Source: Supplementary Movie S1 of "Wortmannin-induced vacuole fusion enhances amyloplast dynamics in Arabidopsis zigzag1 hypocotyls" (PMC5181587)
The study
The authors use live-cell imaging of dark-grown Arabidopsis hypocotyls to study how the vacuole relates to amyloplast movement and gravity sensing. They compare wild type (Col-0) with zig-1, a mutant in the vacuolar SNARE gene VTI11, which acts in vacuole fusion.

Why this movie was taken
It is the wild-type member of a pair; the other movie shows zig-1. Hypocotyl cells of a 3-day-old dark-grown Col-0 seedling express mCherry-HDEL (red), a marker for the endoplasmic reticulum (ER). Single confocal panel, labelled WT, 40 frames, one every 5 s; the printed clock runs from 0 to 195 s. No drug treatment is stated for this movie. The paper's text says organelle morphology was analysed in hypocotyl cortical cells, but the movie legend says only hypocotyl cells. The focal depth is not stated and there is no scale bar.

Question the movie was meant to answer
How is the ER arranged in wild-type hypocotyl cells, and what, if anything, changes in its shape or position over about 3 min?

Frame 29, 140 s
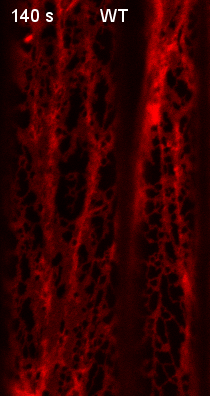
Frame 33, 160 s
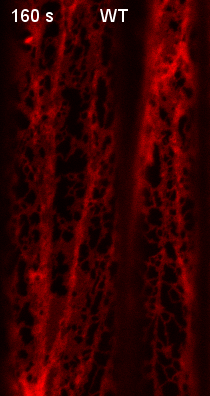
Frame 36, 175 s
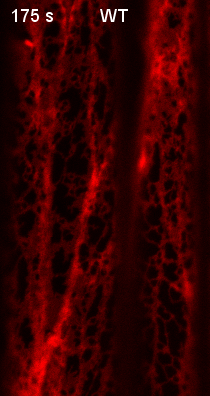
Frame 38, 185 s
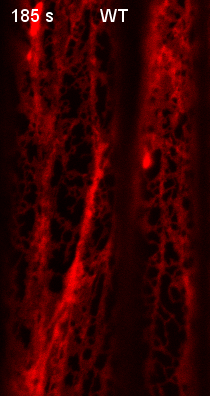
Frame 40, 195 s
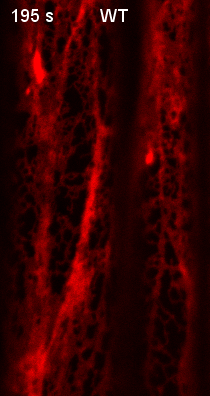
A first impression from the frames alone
A loading front on the oblique strand advances opposite to cargo on a nearby strand. Seen: the far end of the thick ER stretch lies farther from the basal bundle in each displayed frame from 170 to 195 s, and a dense mass behind it also shifts that way between 175 and 185 s. From 180 s the spindle and rod on the side strand move toward the basal end. Organelles moving both ways on plant actin are established. Inference: adjacent strands in one cell may have opposite polarity, and ER may enter a strand as a front. Local filling in sequence could mimic a front.

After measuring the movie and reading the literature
ER fills one strand while cargo descends another
In one wild-type hypocotyl cell, during one episode, bright ER moves up the lower part of a slanting strand while two compact bodies on another strand of the same cell move down; this looks like ordinary streaming, and the slanting strand lights up in two separate zones instead of as a single advancing front.

Three things cannot be tested in this movie: actin polarity, whether membrane or only lumenal marker moves, and whether the behaviour is general. Everything below rests on one episode in one cell. One tested claim failed: that a single front runs from the basal bundle to the tip.

Plant ER is pulled along actin by myosins, and dense ER strands that translocate in bulk are described (PMC7094074). In the last 30 s here, a thin oblique strand thickens. In its lower half a bright mass goes from y 340 to 299 to 274 in frames 36-38 and halts. Eight successive bins peak in near-perfect order away from the base, and brightness falls behind the mass, as expected for a moving packet. The supporting permutation p values (0.009, detrended 0.005) are liberal and come from 24 tests. Template matching confirms only one of the two steps.

The upper half behaves differently. At frames 35-36, y 180-195 is about 5 s.d. above baseline while y 235-255 below it is unchanged and rises only from frame 38. Its far edge moves outward in frames 35-38 at every low threshold, but the last two steps depend on threshold, and the directional test is not significant there. That test also misses the spindle that anyone can see, so this negative is weak. A Y-shaped fork at that point suggests local filling or two bundles closing together; a dim packet slipping past between frames, or supply from another focal plane, is not excluded.

On the side strand both bright bodies, spindle and rod, move toward the base from frame 37. They are probably the ER bodies that the paper says these cells contain. So opposite net movement on two strands of one cell is seen. Opposite actin polarity is an inference, though it is established in root hairs (PMC3953408). The strands meet at the basal bundle, which suits a circulation loop.

Drift and repeated frames are excluded. A focus sweep is unlikely, since the strand was a sharp line beforehand and does not narrow, but late sharpness loss and a left-right brightness change keep it open.

The source paper uses this movie only as the wild-type partner of zig-1. Figs 6, 7, 9 and S3 and the text show no strand kinetics. The zig-1 movie cannot serve as a test.

Verdict: the described movements are there; the explanation is ordinary ER streaming, and the front is only half right. What is left as new is a single example.

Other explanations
A. Local filling or fork zippering in the upper zone, about 0.55 for that zone (compatible with transport below). For: it brightens while y 235-255 is unchanged; a Y fork at y 160-170 in frames 35-37 is replaced by a bright tip with a side shoulder. Against: total excess rises from 3342 to 19330 between frames 33 and 39, much to come from two dim arms; y 215-235 shows a small blip at frame 35 (1.29x, s.d. 0.18), so a dim packet crossing between frames, or supply from outside the optical section, is not excluded. Fork closure was seen by eye, not segmented.
B. Focus sweep along a tilted strand, about 0.1. For: late sharpness loss; left cell brightens 50.5 to 58.0 while right darkens 52.6 to 45.6. Against: strand already a thin line (FWHM mostly 7-10 px at y 200-280) that does not narrow as it brightens. No z-stack, so not closed.
C. Lumenal mCherry-HDEL redistributing in fixed ER, about 0.15; untested.
D. Drift or splice: excluded.

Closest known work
Nearest opened: PMC7094074, review defining ER bulk flow as rapid mass translocation of ER regions by actin and myosin XI-K, up to 1.35 µm/s, as long dense strands, with fusiform bodies as separate moving particles. Same: dense strand ER and moving bodies. Left over: one example of a transient packet that stalls, with opposite traffic on a second strand.
PMC3953408 (opened): bidirectional mitochondria on circular F-actin bundles in root hairs; cites opposite actin polarity within one cell. Same: opposed tracks. Differs: cell type and cargo.
PMC5853952 (opened): hypocotyl ER; warns that flow within ER and translation of ER can be conflated. PMC4033215 (opened): myosin XI and ER remodelling. PMC4591342 (opened): streaming velocities. PMC2504477 and PMC3402901 (opened): nothing relevant in the passages found.
Not readable: PMC2872430, PMC2814503, the likely closest primary papers.

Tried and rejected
Single base-to-tip front: tested by arrival order and gap z-scores, rejected. Patch template flow: locked to static texture, not used. Profile cross-correlation: inconsistent. Directional lag statistic: positive in the lower strand, but misses the visible spindle, so its negatives are not evidence of absence. Repeats in frames 1-10 and 22-33: suggestive only. Drift and splicing: excluded. zig-1 as control: not comparable.

